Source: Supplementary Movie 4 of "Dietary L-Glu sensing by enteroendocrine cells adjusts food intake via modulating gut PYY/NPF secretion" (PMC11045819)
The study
The authors use genetic tools to manipulate hormone-secreting EECs of the adult fly midgut without affecting the brain, and test how these cells respond to diet, how calcium relates to their peptide secretion, and how this bears on food intake.

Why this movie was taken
It is the control (tap1.3-B-Gal4>GCaMP6f + attp empty, no gene knocked down) for movies in which calcium-handling genes are knocked down in the same cells. The midgut was dissected from a mated female, 3-5 days after eclosion, raised on cornmeal food, and imaged live in a gelatin-based gel. The calcium sensor GCaMP6f (green, brighter when cytosolic calcium rises) is driven in a subset of EECs. Single panel, green channel only; a single confocal layer, acquired every second for 10 min at about 25 °C. The printed clock runs from 0 to 09:59 (min:s). Scale bar 20 µm.

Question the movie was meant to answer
How does the calcium signal in individual EECs of a control gut behave over 10 minutes?

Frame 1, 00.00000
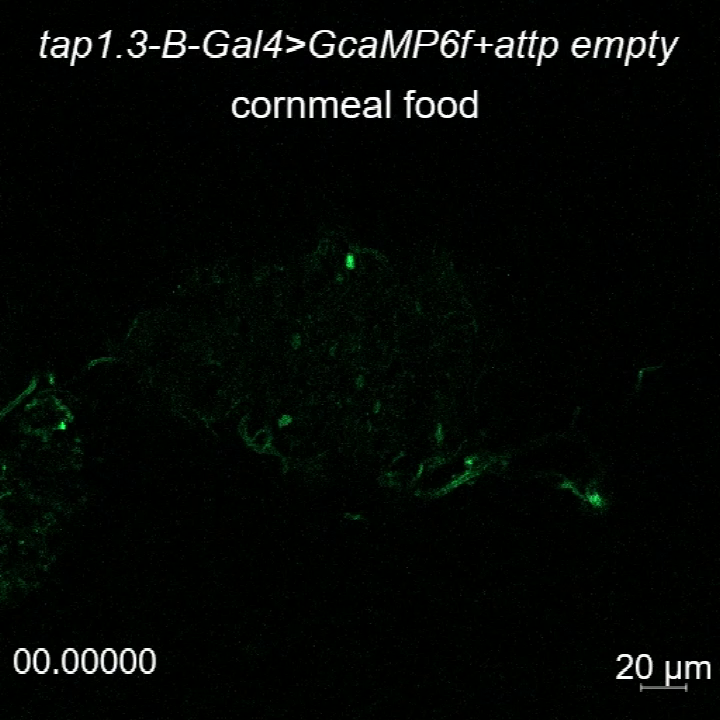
The adult fly midgut is a tube of one-layered epithelium, mostly absorptive enterocytes renewed by stem cells, wrapped in visceral muscle and supplied by tracheae. Enteroendocrine cells sit scattered among the enterocytes. In other work, many of these cells sense the lumen with an apical tip and release peptide hormones from dense-core vesicles basally. A rise in cytosolic calcium, from channels in the plasma membrane or from ER stores, normally promotes that release, while pumps return calcium to rest. GCaMP6f reports this calcium in a subset of enteroendocrine cells, not the secretion itself. With no gene knocked down, this gut should show how much the cells fire by themselves, without a fresh meal or brain input.

At the start most of the labelled cells look quiet: several small, separate cell bodies are barely brighter than the surrounding epithelium. One compact cell at the gut margin and a small spot in the neighbouring gut piece are much brighter, so calcium may already be high there, though one frame cannot separate that from stronger sensor expression or better focus. The curved strands along the gut edge are probably tracheae or other autofluorescent tissue rather than enteroendocrine cells. Only changes over time will show which cells are active.

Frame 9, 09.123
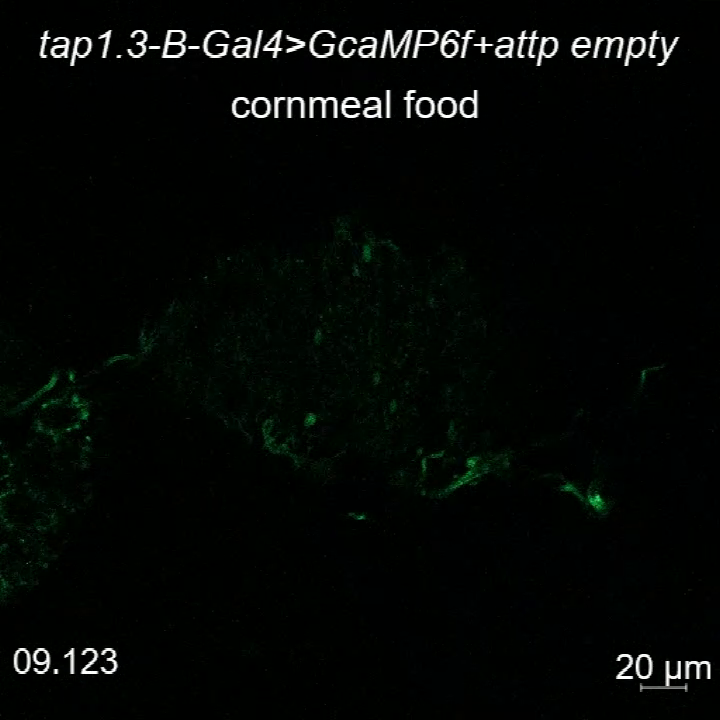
The compact enteroendocrine cell at the gut margin loses most of its signal within about five seconds, so its cytosolic calcium was probably high at the start and is now falling toward rest. It stays visible but dims to near the level of its quiet neighbours, which stable high sensor expression alone cannot explain. Pumps moving calcium into the ER or out of the cell probably cause the drop, and its onset was missed. The other labelled cells show no clear flare, which suggests that firing is cell by cell rather than shared.

The gut wall also moves: cells in the middle shift up to about 10 µm while tissue at the far end hardly moves. This is local deformation, probably visceral muscle contraction, which continues without the brain. It could carry a cell partly out of the focal plane, so some of the dimming may not be calcium. The spot in the adjoining gut piece fades just as its ring of tissue swings several micrometres, so for that spot a change of focus is at least as likely as a fall in calcium.

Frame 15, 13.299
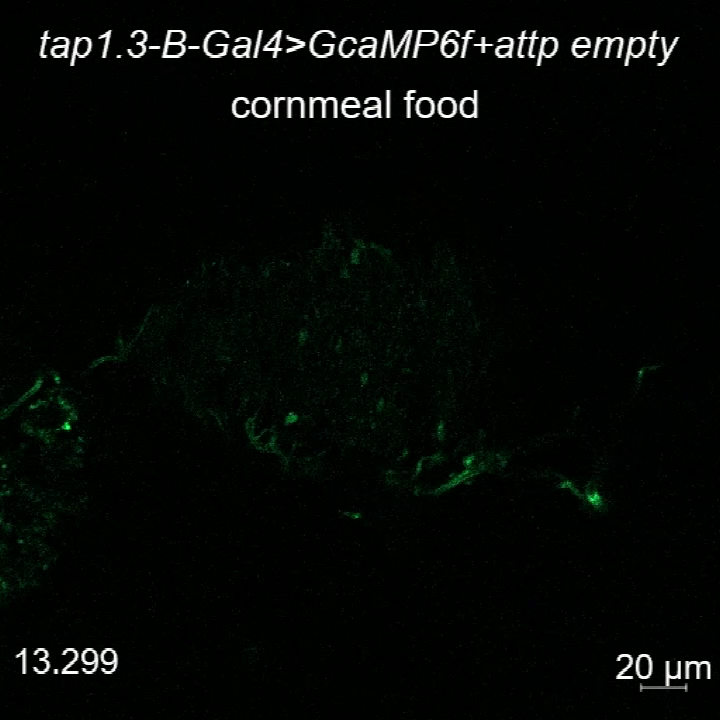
The compact enteroendocrine cell stays dim although the muscle relaxes and the gut slides back to where it started, so its earlier fall was probably a real return of calcium toward rest and not a loss of focus. The other labelled cells of the main gut also stay near their low level, so no cell visibly fires here.

The adjoining gut piece behaves differently: a spot about 3 µm across, on the rim of a ring-shaped patch of tissue, brightens within about four seconds as that tissue returns to its starting position. It faded when the ring swung out and comes back when the ring swings back, so it is probably a steadily bright structure re-entering the focal plane. A calcium rise cannot be excluded from one cycle. The spot is smaller than a typical enteroendocrine cell body, so it may not be a whole cell. The middle of the gut moves back by about 7–8 µm while the far end barely moves, consistent with a contraction ending.

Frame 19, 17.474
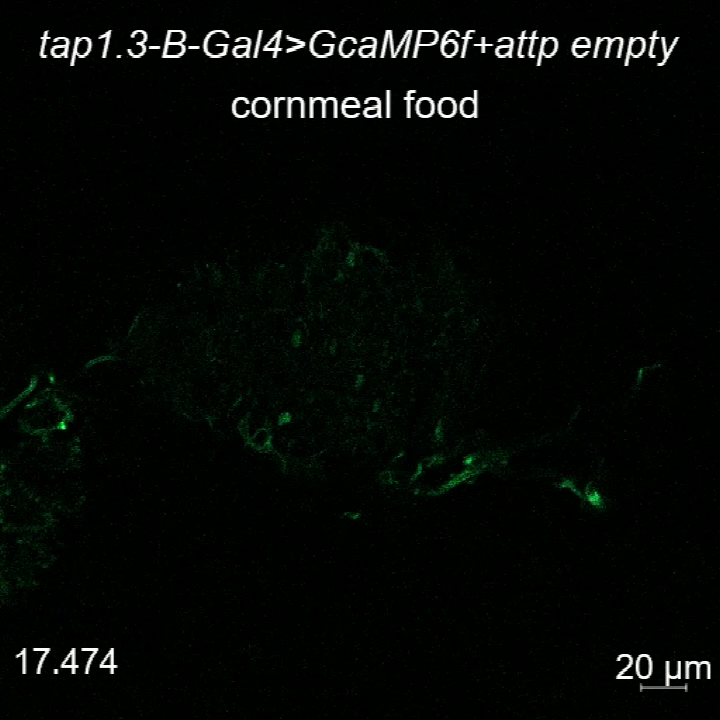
The gut rests between contractions and no labelled cell flares. The compact cell at the gut margin has settled near the level of its scattered neighbours, so its calcium has probably been cleared almost fully within about 15 seconds of the start of the recording. Nothing suggests a rise spreading between cells.

The small spot on the rim of the adjoining gut piece stays bright for as long as the tissue stays in this relaxed position, moving only about 2 µm. That is what a steadily bright structure held in the focal plane would do, although calcium that stays high would look the same; whether it fades with the next contraction will help to decide. One cell body in the middle looks slightly larger and clearer, but the surrounding epithelium also sharpens, so a shift in focus probably explains it. The middle of the gut slides about 2–3 µm while the far end holds still, consistent with weaker muscle movement or relaxation.

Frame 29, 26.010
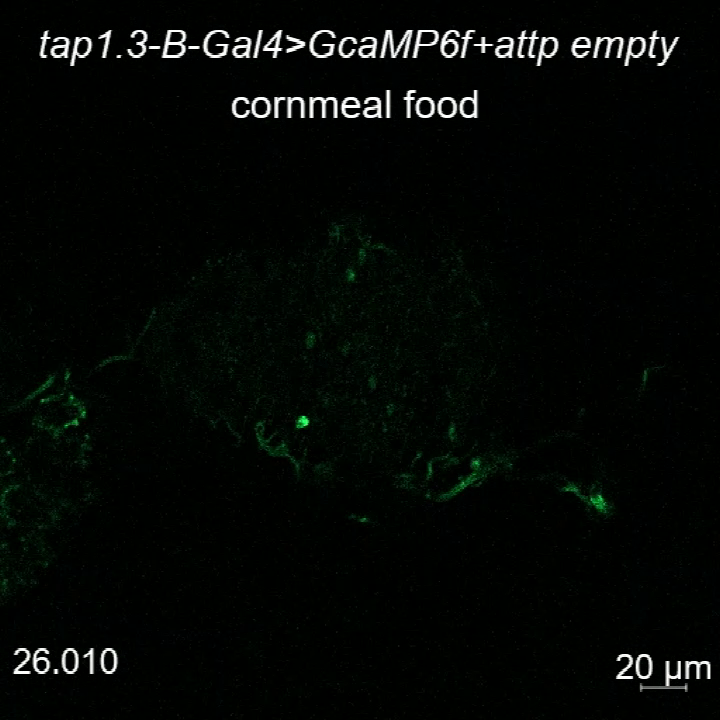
A second enteroendocrine cell, beside the curved strand on the margin opposite the compact cell, fires: its cytosolic calcium jumps between 17.5 and 21.8 s while the gut hardly moves, so a focus change is an unlikely explanation. GCaMP6f goes from a low level to the brightest signal in the field and by 26 s has only begun to fall. Calcium probably enters quickly through channels, perhaps with ER release, and pumps then clear it more slowly. The spike comes without a fresh meal or the brain and could promote peptide release, which the sensor does not show.

The compact cell that was bright at the start stays dim through this, so the two cells do not share their timing. Its close neighbour, about 8 µm away, becomes modestly brighter at the same time and holds that level to 26 s while the tissue moves, which suggests a small calcium rise there. The other labelled cells stay dim. The spot in the adjoining gut piece fades as the tissue swings again by about 6–7 µm, which strengthens the focus explanation for it.

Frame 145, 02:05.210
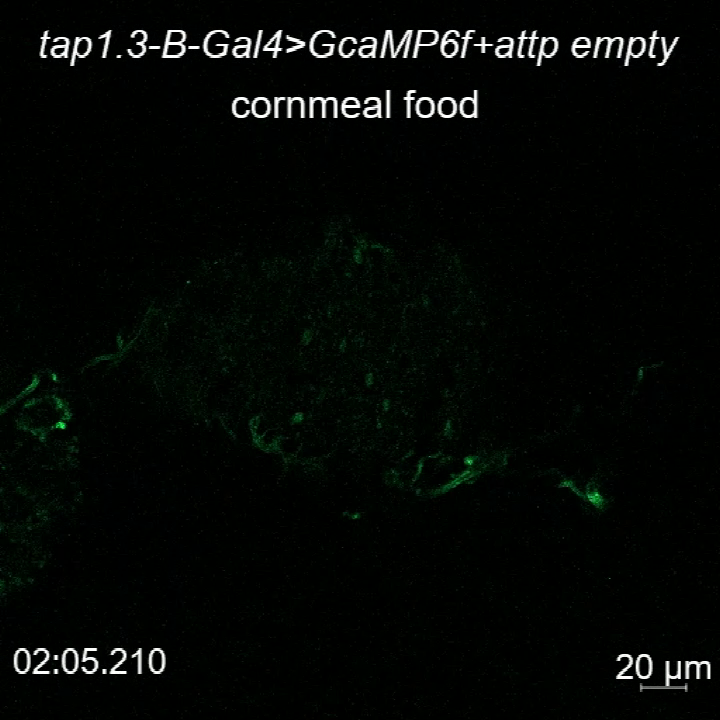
The labelled cells fall almost silent for more than a minute and a half, showing that spontaneous firing has long gaps and is not a steady rhythm. The strand cell clears its calcium over roughly 20 seconds and then stays near rest, with no full spike up to 02:05. Its neighbour across the gut and the compact cell also stay dim. The one exception is a small cell about 16 µm from a tapered cell near the far end: it brightens at 01:43 to several times its resting level and is almost back within four seconds, so calcium probably rose briefly there alone. Brief spikes could still have been missed.

The muscle keeps contracting about every 21 seconds throughout, so the quiet gut is still alive, and contraction by itself does not make these cells fire. The spot in the adjoining gut piece lights up each time the tissue relaxes and fades each time it contracts, which fits a steadily bright structure moving through the focal plane rather than calcium spikes. A further small body at the gut edge shows only around one contraction, so movement may be what reveals it.

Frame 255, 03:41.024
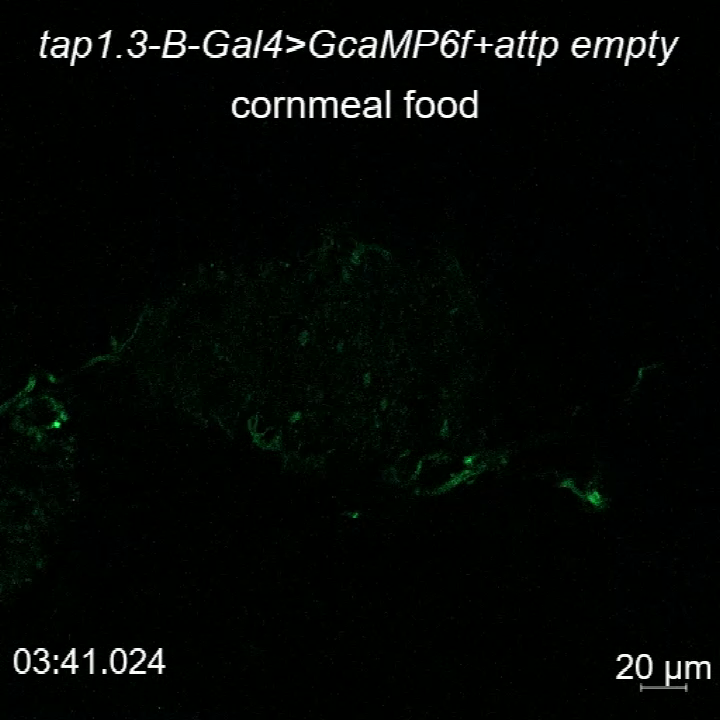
Firing resumes, first singly and then in a pair. The strand cell spikes at 02:09 and declines over about 20 seconds. The compact cell on the opposite margin then spikes at 02:22 and again at 02:43, returning close to rest in between. Both of its rises appear as the gut contracts, yet it is still bright about four seconds later when the tissue has moved most of the way back, so a real calcium rise fits better than focus. Its close neighbour, about 8 µm away, stays dim each time.

At 03:10.6, as the gut relaxes after a contraction, the strand cell and the tapered cell, about 65 µm apart on the same margin, are both at very high calcium. The strand cell was visible and at rest at 03:06, so its rise took less than about four seconds; the tapered cell is out of view during the contraction and could have started a little earlier. Both are still very bright at 03:16, clearly dimmer by 03:20 and near rest by 03:28, with the tissue almost still, so calcium clearance by pumps explains the fall. Labelled cells between them stay dim, so a wave passing through every cell is unlikely. A shared trigger that sets off only responsive cells, or coincidence, remains possible.

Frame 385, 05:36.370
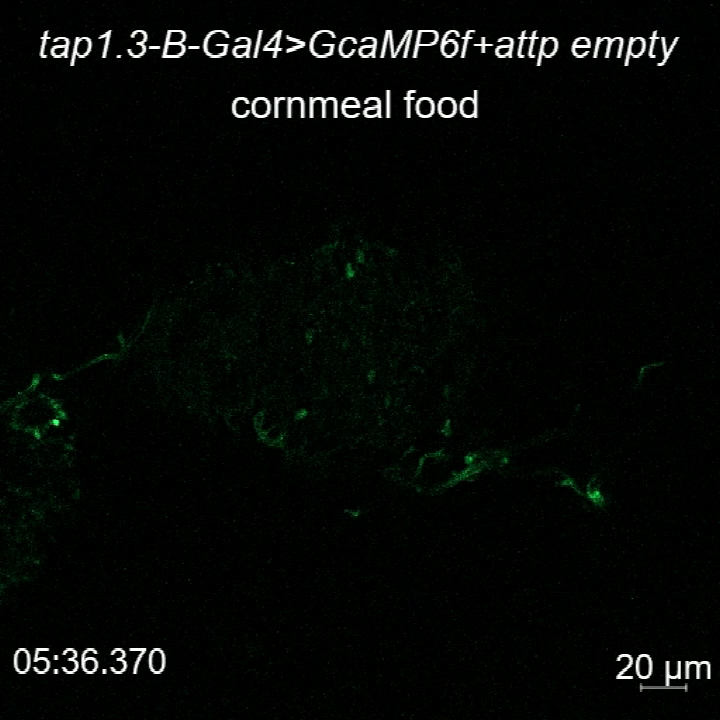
Four enteroendocrine cells and a small fifth one spike at different times, showing that this gut has several spontaneously active cells. The small cell near the tapered one flares alone at 03:55. The strand cell rises at 04:08.6 and holds high calcium for about 13 seconds, and the compact cell on the opposite margin joins it at 04:17. The compact cell spikes again, alone, at 04:48. The tapered cell, whose shape is expected of a lumen-sensing cell, has high calcium at 05:08.8, holds it for at least four seconds, then declines.

As it dims, the compact cell, about 80 µm away, flares by 05:18.5 and stays high to 05:27. Its close neighbour, about 8 µm away, is still dim at 05:22.7 but very bright by 05:27. The compact cell falls by 05:32; the neighbour lags and is still moderately raised at 05:36. Both remain visible while dim, so calcium clearance explains the fall better than lost focus. A paracrine signal or local stretch could pass excitation between the neighbours, but the compact cell's spikes at 04:17 and 04:48 left its neighbour dim, so any such link is not fixed. Three labelled cells in the middle of the gut stay dim throughout.

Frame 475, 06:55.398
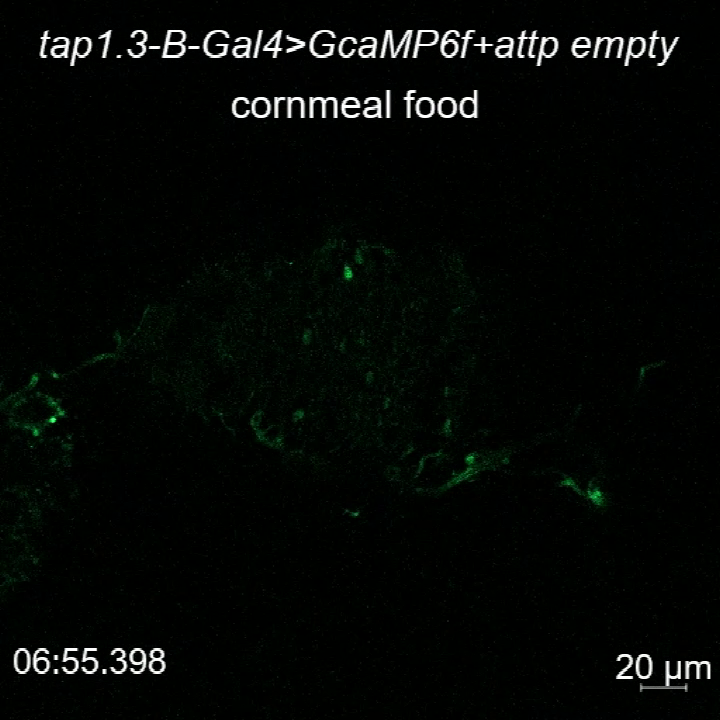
The enteroendocrine cells keep spiking, mostly one after another, and each uses its own timing, so calcium firing looks largely cell-autonomous. The compact cell flares alone at 05:53 and fades by about 06:06, just as the strand cell on the other margin rises. The strand cell falls again and then repeats: calcium is very high at 06:29 and 06:33, lower by 06:37 and near rest by about 06:46, a second spike about 23 seconds after the first. As it falls, the small cell about 65 µm away, close to the tapered cell, flares at 06:37 and is still raised at 06:50, returning to rest only by 06:55. Its rise and the strand cell's fall begin before the large contraction at 06:41, so focus loss explains them poorly.

By 06:55 the compact cell's neighbour rises from near rest within about five seconds, less strongly than a full spike, while the compact cell 8 µm away stays dim. That argues against a fixed coupling between these two. Labelled cells between the active ones stay dim, so no wave is apparent. Calcium returning to rest after the completed spikes fits working pumps in this control gut.

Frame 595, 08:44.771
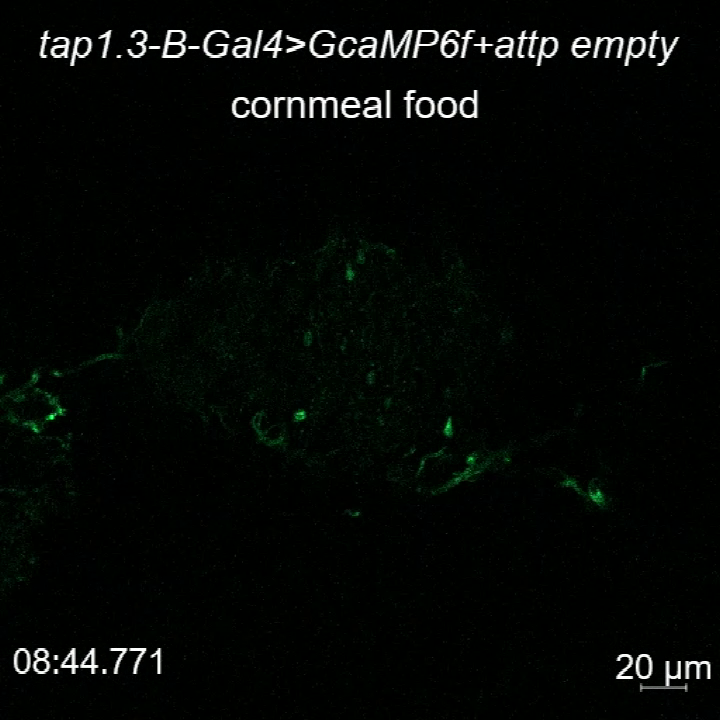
Spikes become frequent and begin to overlap, ending in three separate enteroendocrine cells raising calcium together. The compact cell is high from 07:08 to about 07:21; the strand cell joins at 07:12, partly recovers and rises again at 07:25. The small cell near the tapered one flares briefly at 07:34. The tapered cell rises at 07:59 and the strand cell at 08:07, each recovering over about 15–20 seconds. The compact cell's neighbour fires alone at 08:26.7, during a strong contraction, and has lost about half its signal by 08:31.

At 08:36 this neighbour brightens again together with the strand cell and the tapered cell, some 64–80 µm apart. The other labelled cells and the epithelium do not brighten, so focus cannot easily explain it. All three are falling but still raised at 08:44, the neighbour least, perhaps because entry, pumping or peak load differs. A purely cell-autonomous picture is therefore too simple, although chance overlap remains possible because these cells fire often. The contraction near 08:26 could have stretched or primed them, but many contractions pass without such a burst. The compact cell stays dim while its neighbour fires twice, again arguing against obligatory coupling.

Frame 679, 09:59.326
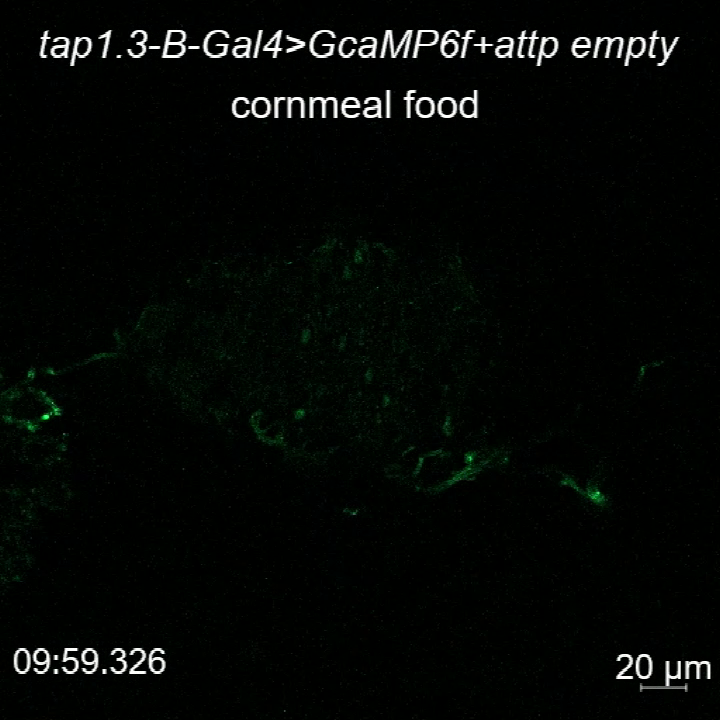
A second three-cell burst comes before the gut falls quiet. The compact cell spikes alone at 08:49. Then, between 08:57.6 and 09:02, the compact cell, its close neighbour and the strand cell on the other margin all jump to very high calcium, while the tapered cell stays dim. Which cells join therefore differs from the burst at 08:36, and the two neighbours can rise together as well as apart. The compact cell fires once more at 09:16, while its neighbour keeps declining and the strand cell rests.

The strand cell fires last, and alone: it rises between 09:24 and 09:29, falls clearly by 09:38 with the tissue almost still, and is near rest by 09:50 in almost the same position, so pumps clearing calcium explain the fall better than lost focus. The contraction around 09:42 is followed by no visible flare, which weakens stretch as a sufficient trigger. The recording ends with every labelled cell near rest.

Over ten minutes, then, a few cells in this control gut spike repeatedly, sometimes together, while others stay quiet. Probably each active cell has its own excitability, perhaps tuned by shared local signals. Brief spikes may escape the roughly four-second sampling, and peptide release remains unmeasured.

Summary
Scattered among midgut absorptive cells, enteroendocrine cells are known to release peptides when cytosolic calcium rises; GCaMP6f reports that rise, not secretion. In this control gut, calcium spikes without the brain. The compact cell is high at the start and dims within seconds. The strand cell on the opposite margin spikes at 22 s, then all cells are nearly silent until 02:09. From there spikes recur to the end: 24 of 35 visible onsets fall in the second half. The strand cell fires about 12 times, the compact cell 10 times after its initial high, its neighbour 8 µm away 5 times, and the tapered cell and a small cell near it 4 times each. Three cells fire together at 08:36 and again, in another combination, at 09:02. After the strand cell's last spike at 09:29 the gut ends at rest. A flare typically takes about 14 s from first appearance to fall to a quarter of its height, probably as pumps clear calcium. The gut contracts about every 24 s throughout. The spot in the adjoining piece follows those contractions, so it probably reflects focus. Three labelled cells in the middle never visibly fire.

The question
In this control gut, a few enteroendocrine cells produce repeated, transient calcium spikes that return close to rest, while others stay quiet. Rates differ: about 20 mHz for the strand cell, 17 mHz for the compact cell and 7–8 mHz for the other three. Earlier work on the middle midgut also found single-cell oscillations in these cells, at about 15 mHz per gut [PMC9450890]. Intervals are irregular, from about 10 s to almost 3 min; only the strand cell becomes fairly regular, with its last three intervals 26–29 s. The movie answers the question for this gut. Limits are one optical layer, gut movement, image updates about 4.4 s apart, peaks that reach the top of the display range, and one gut without a knockdown comparison. True spike heights, brief spikes and secretion remain unknown. Another control gut from the same study also has a few repeatedly active cells among quieter ones, but some of its flares last longer.

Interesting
1. Muscle movement may relate to firing differently in different cells. Six of the compact cell's ten spikes appear while the gut is contracted, which is only about 28% of the time, whereas 11 of the strand cell's 12 appear while it is relaxed or nearly so. Stretch-sensitive channels could link contraction to the compact cell, but confidence is low: the bias is borderline, and most contractions trigger nothing. Enteroendocrine cells also oscillated in guts treated with isradipine to reduce contraction [PMC9450890], so strong contraction is probably not required. The link could even run the other way, since the enteroendocrine peptide DH31 makes gut muscle contract [PMC6138423]. Faster volumetric imaging with a calcium-insensitive reference, with and without contraction, would test this.

2. The two close neighbours fire apart most of the time, near together at 05:18–05:27 and in step at 09:02, so fixed coupling is unlikely (moderate confidence). Simultaneous onsets among four cells occur more often than randomly shifted timing predicts, but this weakens when the busier second half is allowed for, so a shared signal is only a low-confidence idea. A gap-junction blocker abolished oscillations in these cells in other work [PMC9450890], so indirect coupling through enterocytes is worth testing, along with blocking peptide receptors.

3. Quiet cells persist beside active ones: three cells in the middle stay dim through all ten minutes although they remain visible. Subtypes may differ in channels or sensor level. Confidence is moderate for the difference, low for its cause. Stain the imaged cells for peptides, and depolarize with potassium to test responsiveness.

